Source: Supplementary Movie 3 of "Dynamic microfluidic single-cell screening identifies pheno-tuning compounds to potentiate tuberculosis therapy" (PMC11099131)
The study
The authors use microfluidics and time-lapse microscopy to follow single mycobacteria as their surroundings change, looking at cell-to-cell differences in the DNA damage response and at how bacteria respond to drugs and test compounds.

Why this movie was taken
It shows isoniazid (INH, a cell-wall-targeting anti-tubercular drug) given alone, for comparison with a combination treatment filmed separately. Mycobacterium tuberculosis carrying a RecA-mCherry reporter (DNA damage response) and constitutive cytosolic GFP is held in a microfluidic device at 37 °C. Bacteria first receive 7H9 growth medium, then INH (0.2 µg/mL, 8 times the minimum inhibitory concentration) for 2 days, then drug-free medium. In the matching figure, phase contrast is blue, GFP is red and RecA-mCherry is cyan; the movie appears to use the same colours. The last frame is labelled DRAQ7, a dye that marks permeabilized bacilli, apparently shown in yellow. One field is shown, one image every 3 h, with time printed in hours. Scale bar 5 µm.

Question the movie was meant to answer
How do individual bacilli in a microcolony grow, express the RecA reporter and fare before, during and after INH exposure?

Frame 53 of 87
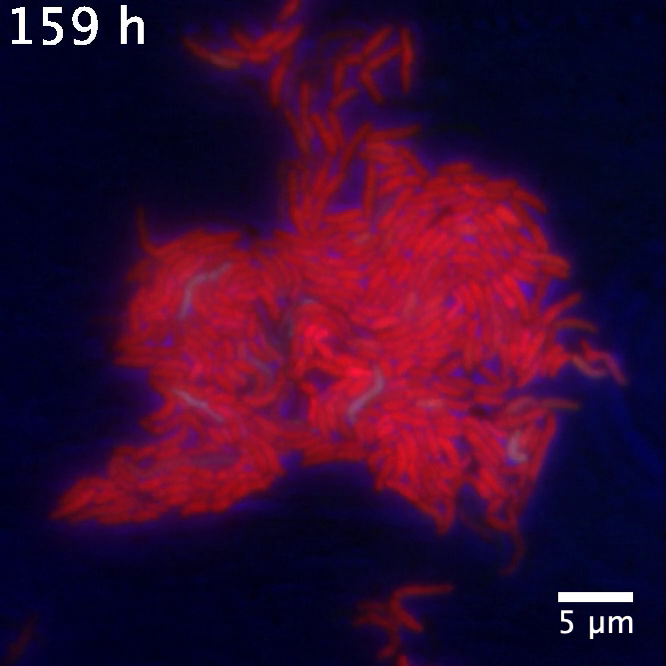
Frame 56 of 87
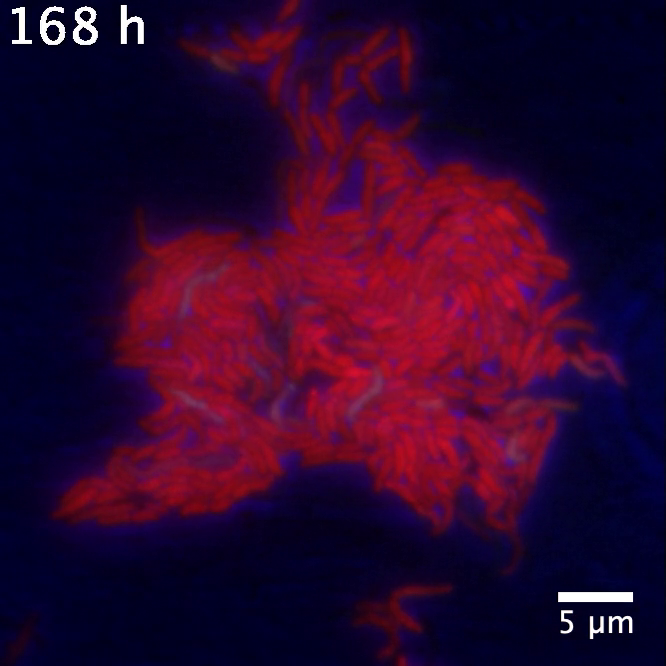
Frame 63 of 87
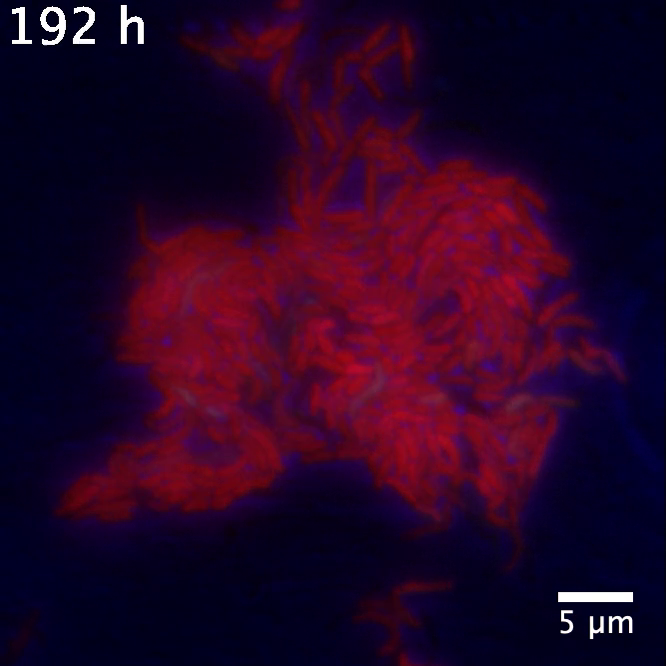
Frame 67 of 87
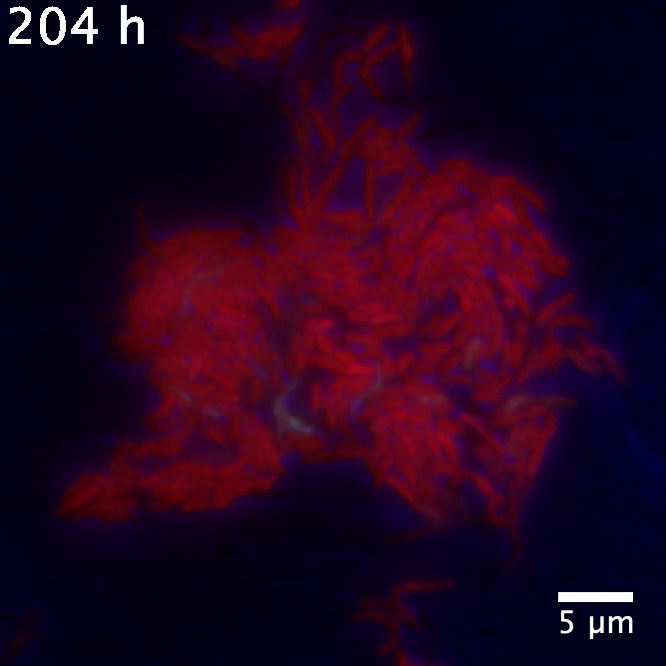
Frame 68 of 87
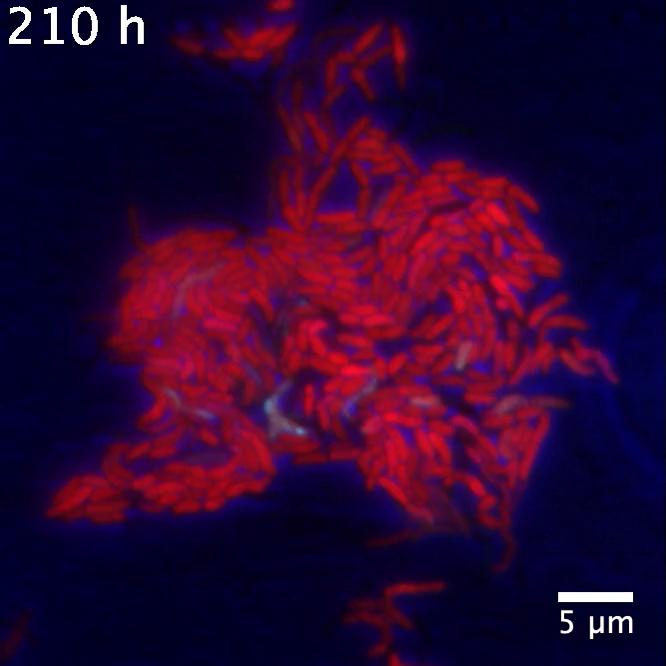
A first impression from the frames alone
One marginal site resumes growth about 2.5 days after washout while nearly all intact neighbours stay arrested. Seen: a rod as GFP-bright as its neighbours sends out a thin process from about 177 h and dims as it lengthens. A bundle follows, and its cells are thin and GFP-dim beside plump, bright, static rods. Inference: GFP dilution marks exit from arrest, and recovery is a rare single-cell event rather than a slow recovery of the whole colony. The outward-facing edge may matter, through release from packing or access to medium, or the cell may simply be a persister or a mutant.

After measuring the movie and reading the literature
One colony-edge cell regrows after isoniazid, neighbours stay still
In one hand-picked tuberculosis colony, a single spot at the edge starts growing again about two to two and a half days after isoniazid is washed away while almost all intact neighbours stay still, which the source paper already counts as rare regrowth.

Not testable here: whether the regrower is tolerant or resistant (no re-exposure or sequencing) and whether edges matter (no unselected colonies). A test of GFP dimming as a regrowth flag came out against it: 9 of 520 non-growing patches dim to 0.6 or less by frame 65 and 68 of 520 by frame 82.

The event itself is real. After two days of isoniazid and a return to plain medium, this colony is almost motionless, yet one clear site at its lower margin grows, among about 215 resolved objects. INH is labelled from 54 to 111 h. The founder's tip is flat just before, creeps at frame 54, is clearly extending by frame 59 (177 h) and has moved about 2.5 um by frame 65. New area reaches about 49 um2, doubling in roughly 18.5 h; other edges show no such rise. Elsewhere patches shift a median of 1 px, against 3.6 px during early INH growth. The bundle excludes DRAQ7, and only 1.9% of bright static-rod pixels are DRAQ7-bright.

The regrower also dims. Its relative GFP halves while an isolated static rod and the median of 520 patches stay level, so display fading and the frame 68 jump are not the cause. Colony GFP doubled across arrest, and the bundle returns to about the growing level. Dilution by growth fits, but thinness may contribute, and in Movie 4 the regrowing area brightens again.

Why this cell is unknown. It resembled its lobe in GFP and RecA. Its end crept about 0.5 um through INH and early washout, so it was slow rather than frozen. That is far less than a resistant cell growing at the later rate should manage, which favours tolerance, by inference. The edge idea is weak: 61 of about 215 objects lie near the edge, so one edge event is unremarkable, and an interior candidate remains undecided.

The paper has the main point. Fig 5d plots a regrown class of about 1% beside about 45% intact, Fig 5e shows this colony, and the legend states that it was selected for regrowth. Supplementary Figs 11 and 12 add bulk rebound and reporter growth only. INH persisters and fluorescence dilution are in print, as is bulk regrowth. What remains is one lag and one GFP trace, so interest is low.

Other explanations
1) Pre-existing INH-resistant mutant (0.12). For: slow creep of the founder end during INH; katG mutants arise in INH-exposed chemostats (PMC6879242). Against: at the later doubling time of 18.5 h it should have doubled about three times during the 57 h of INH, and it stayed flat in washout frames 46-53 (inference). Untested by re-exposure.
2) Mutation arising later (0.02). Not needed for growth in drug-free medium; not testable.
3) Edge position promotes regrowth (0.1). For: the site opens into free space; Movie 4's measured new area is outside the old outline, though that measure counts only free space and so is biased. Against: 61 of about 215 objects lie near the edge, so one event there has roughly a 0.28 chance without any effect; only selected colonies; interior regrowth is harder to see and one interior candidate exists.
4) Dimming is bleaching, defocus or scaling (0.05). Against: static rod and 520-patch median stable.
5) Dimming is thinness or optical path (contributes, 0.3). Not separable in 2D display data.
6) Dimming through leakage, as in dying patches (0.05 for this site). Against: the site grows and excludes DRAQ7.
7) Drift or a cell floating in (0.02). Against: continuous extension and exponential area.

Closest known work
Nearest: PMC11099131 (source, opened): the same event counted as 'Regrown'; lag, place and GFP fall not described.
PMC5080378 (opened, excerpts): INH persisters, 1% or less, INH-sensitive on regrowth; no movie of exit.
PMC5042079 (opened, excerpts): fluorescence dilution as a replication measure in mycobacteria; inducible reporter.
PMC13288934 (opened, excerpts): Timer reporter of INH-induced replication arrest; no washout regrowth found in the passages read.
PMC6879242 and PMC11304720 (opened, excerpts): bulk regrowth during INH exposure, only partly due to resistant mutants.
PMC13155453, PMC12714215 (abstract openings only): delayed mycobacterial regrowth after a bacteriostatic inhibitor; dye for replication rate and persister resuscitation.
Left as new: only a lag and a GFP trace for one selected regrowth site.

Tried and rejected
Optical flow returned no output, replaced by patch matching. Tip tracking failed after frame 65, replaced by occupied area. Fixed-box static-rod readout drifted off the rod after frame 74 and was not used there. My earlier statement that the founder was static through INH was narrowed after a check. Falling GFP as an early regrowth flag: rejected as a stand-alone flag. Integrated GFP in a fixed window (228-285 through frame 61, 232-240 after; windows from 219 at frame 50) is compatible with dilution but includes static cells, so not counted as proof. Interior RecA-bright cell as second regrowth site: undecided; rise spans the frame 68 refocus and its DRAQ7 is mixed (median 54, rest 44). Edge test in Movie 4 counts only new area outside the old colony, so it cannot test the edge effect. Movies 1 and 2 not opened: M. smegmatis, hours-long, by their descriptions.

